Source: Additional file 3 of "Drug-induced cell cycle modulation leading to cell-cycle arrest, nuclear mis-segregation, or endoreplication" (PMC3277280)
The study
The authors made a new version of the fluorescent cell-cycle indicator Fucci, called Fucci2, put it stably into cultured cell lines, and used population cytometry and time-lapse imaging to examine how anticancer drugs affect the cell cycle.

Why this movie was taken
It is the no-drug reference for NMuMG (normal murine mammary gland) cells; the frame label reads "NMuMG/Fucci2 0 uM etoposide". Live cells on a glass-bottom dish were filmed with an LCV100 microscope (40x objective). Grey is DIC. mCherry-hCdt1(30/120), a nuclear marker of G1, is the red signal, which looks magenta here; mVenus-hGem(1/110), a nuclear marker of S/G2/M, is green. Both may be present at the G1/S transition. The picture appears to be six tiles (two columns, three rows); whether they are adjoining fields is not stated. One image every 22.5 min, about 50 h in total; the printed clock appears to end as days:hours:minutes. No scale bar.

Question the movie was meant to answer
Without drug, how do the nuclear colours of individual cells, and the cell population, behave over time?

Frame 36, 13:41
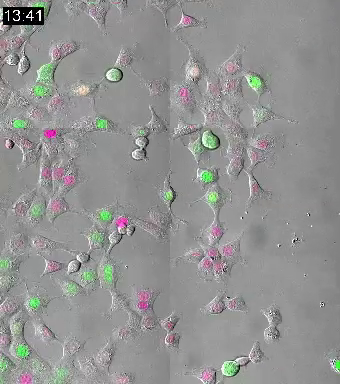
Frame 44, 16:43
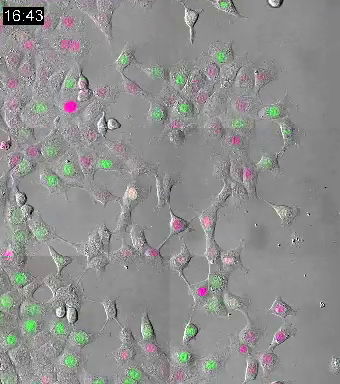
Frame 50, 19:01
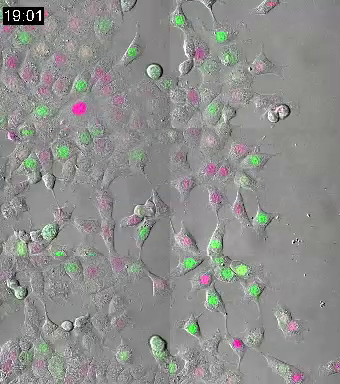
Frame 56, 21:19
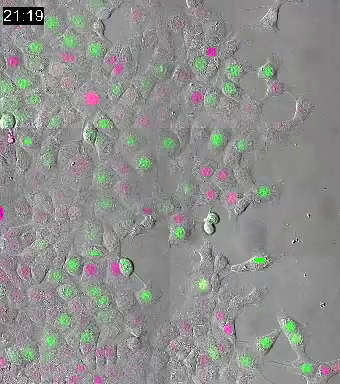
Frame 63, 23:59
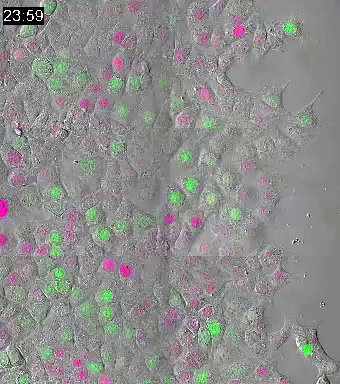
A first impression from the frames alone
A G1-looking cell keeps the Cdt1 reporter into mitosis and passes it to both daughters. Seen: one large nucleus stays intensely mCherry-positive for about 9-10 h, while many neighbours exchange markers. It pales to a mixed signal late, rounds with both reporters through its body at 23:13, and leaves two smaller mCherry nuclei at 23:36. Established: SCF-Skp2 should clear this fragment in S/G2. Inference: an excessive reporter load, weak Skp2/CDK2 activity, or a truncated or abnormal S phase (for example a polyploid or long-G1 cell) could break the usual reading. The daughters start with inherited mCherry, so their marker would not report newly built G1 signal. mCherry alone would then overcount G1 in a bright subpopulation, which matters when the same readout is used for drug arrest.

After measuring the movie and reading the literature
One bright cell passes G1 marker to daughters
One unusually large, bright mouse cell in the undrugged movie still held its G1 colour when it divided, and both daughter nuclei were already red one frame later, whereas six nearby newborn pairs were colourless.

Limits first. This is one NMuMG cell, in a compressed colour movie whose red is clipped. The cause cannot be tested: there are no raw intensities, DNA content, replication marker or Skp2 data.

What is seen is clear. A large, intensely red nucleus is followed through frames 28-60, about 12 h, with one by-eye link at a tile seam. Green rises late (core G 24 at frame 46, 72 at 55, 175 at 60) while red stays near the display ceiling, so the nucleus becomes pink but never green. It rounds, diffusely pink, at frame 61 (R-G +26). At 62 both daughter nuclei are red (R-G +91 and +86), while 0 of 6 nearby newborn pairs are (R-G -19 to +1).

Brightness alone does not explain it: another bright cell passed through pink to green before rounding, so 1 of 2 bright cells followed carried red into mitosis. The best inference is a reporter load too large to clear in time after a long red phase, in line with the paper's statement that intensity depends on phase duration and with bright G0 cells in Tomura et al.. Visible pink lasted only about 2 h, or 4.6 h from the first slight green rise, so a short S/G2 remains possible.

Repeats are weaker than I first wrote. An undrugged HeLa cell rounds yellow rather than green, which supports both markers persisting into mitosis there. But daughters of a greener HeLa mitosis are also red within two frames, so red HeLa newborns are not evidence of inheritance. The NMuMG cell with etoposide rounds yellow-green and then fragments, confounded by drug. There is no second clean NMuMG example.

The paper's own population figure argues that this is rare. In Fig. 5A the 128 undrugged nuclei in the 4C gallery look green, while pink and yellow nuclei sit in the intermediate-DNA gallery. The gallery may omit cells above 4C and rounded mitoses, so it does not contradict the single event, but it gives no support to a general overcount of G1. The daughters are in G1 anyway; only their early intensity would be inherited. The possible misreading is of the mother, whose S/G2 looks red or pink.

The text and figures viewed do not report carryover. This is an ordinary, apparently rare limit of a degradation-based reporter, and of low interest unless raw data show that it recurs.

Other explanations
1) Truncated S/G2, about 15%: visible pink is short, but clipped red hides its start. 2) Weak SCF-Skp2/CDK2, about 10%: untested. 3) Fast new synthesis in the daughters, about 5%: HeLa daughters of a green mitosis are red within two frames, so this is real in HeLa; in NMuMG 0 of 6 newborn pairs were red and the focal body was already pink at 61. 4) Other cells moved in or overlapped, about 3%: two nuclei replace the rounded cell; a third faint magenta nucleus lies at lower left before and after. 5) Display or bleed-through artefact, about 2%: neighbours in the same frames look normal. Polyploidy or fusion (bright nucleus overlaps a dividing cell at frames 33-35) could lie behind explanation 1 or the load; neither is shown.

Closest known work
Nearest opened: PMC3774768 (Tomura 2013, a check, passages only): the hCdt1(30/120) signal is several times brighter in G0 than in cycling G1, and may accumulate with phase length. Same: reporter overload after a long G1/G0. Left as new: one example where the red survives mitosis into both daughters; passages read do not mention that. PMC3277280 (source, opened): intensity depends on phase duration; no carryover. PMC10958192 (Fucci5) and PMC13705591 (FuChi): abstracts seen in search only, not opened. Seven title/abstract searches found no exact match, which is weak evidence of absence.

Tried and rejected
Tracking failed at the tile seam and was restarted. Linear unmixing was not used: overlay nonlinear and red clipped, so no total amounts or half-life. Other bright main-movie nuclei were not repeats: the left-edge pair enters from the border and the pair at frames 50-63 brightens before any division. Pink-blob scan too noisy for a census. Rounded-body detector is selected for green and impure, so no frequency. Red HeLa newborns were dropped as proof of carryover after a control division also gave them. The left daughter's automatic track merges with a neighbour from frame 67.

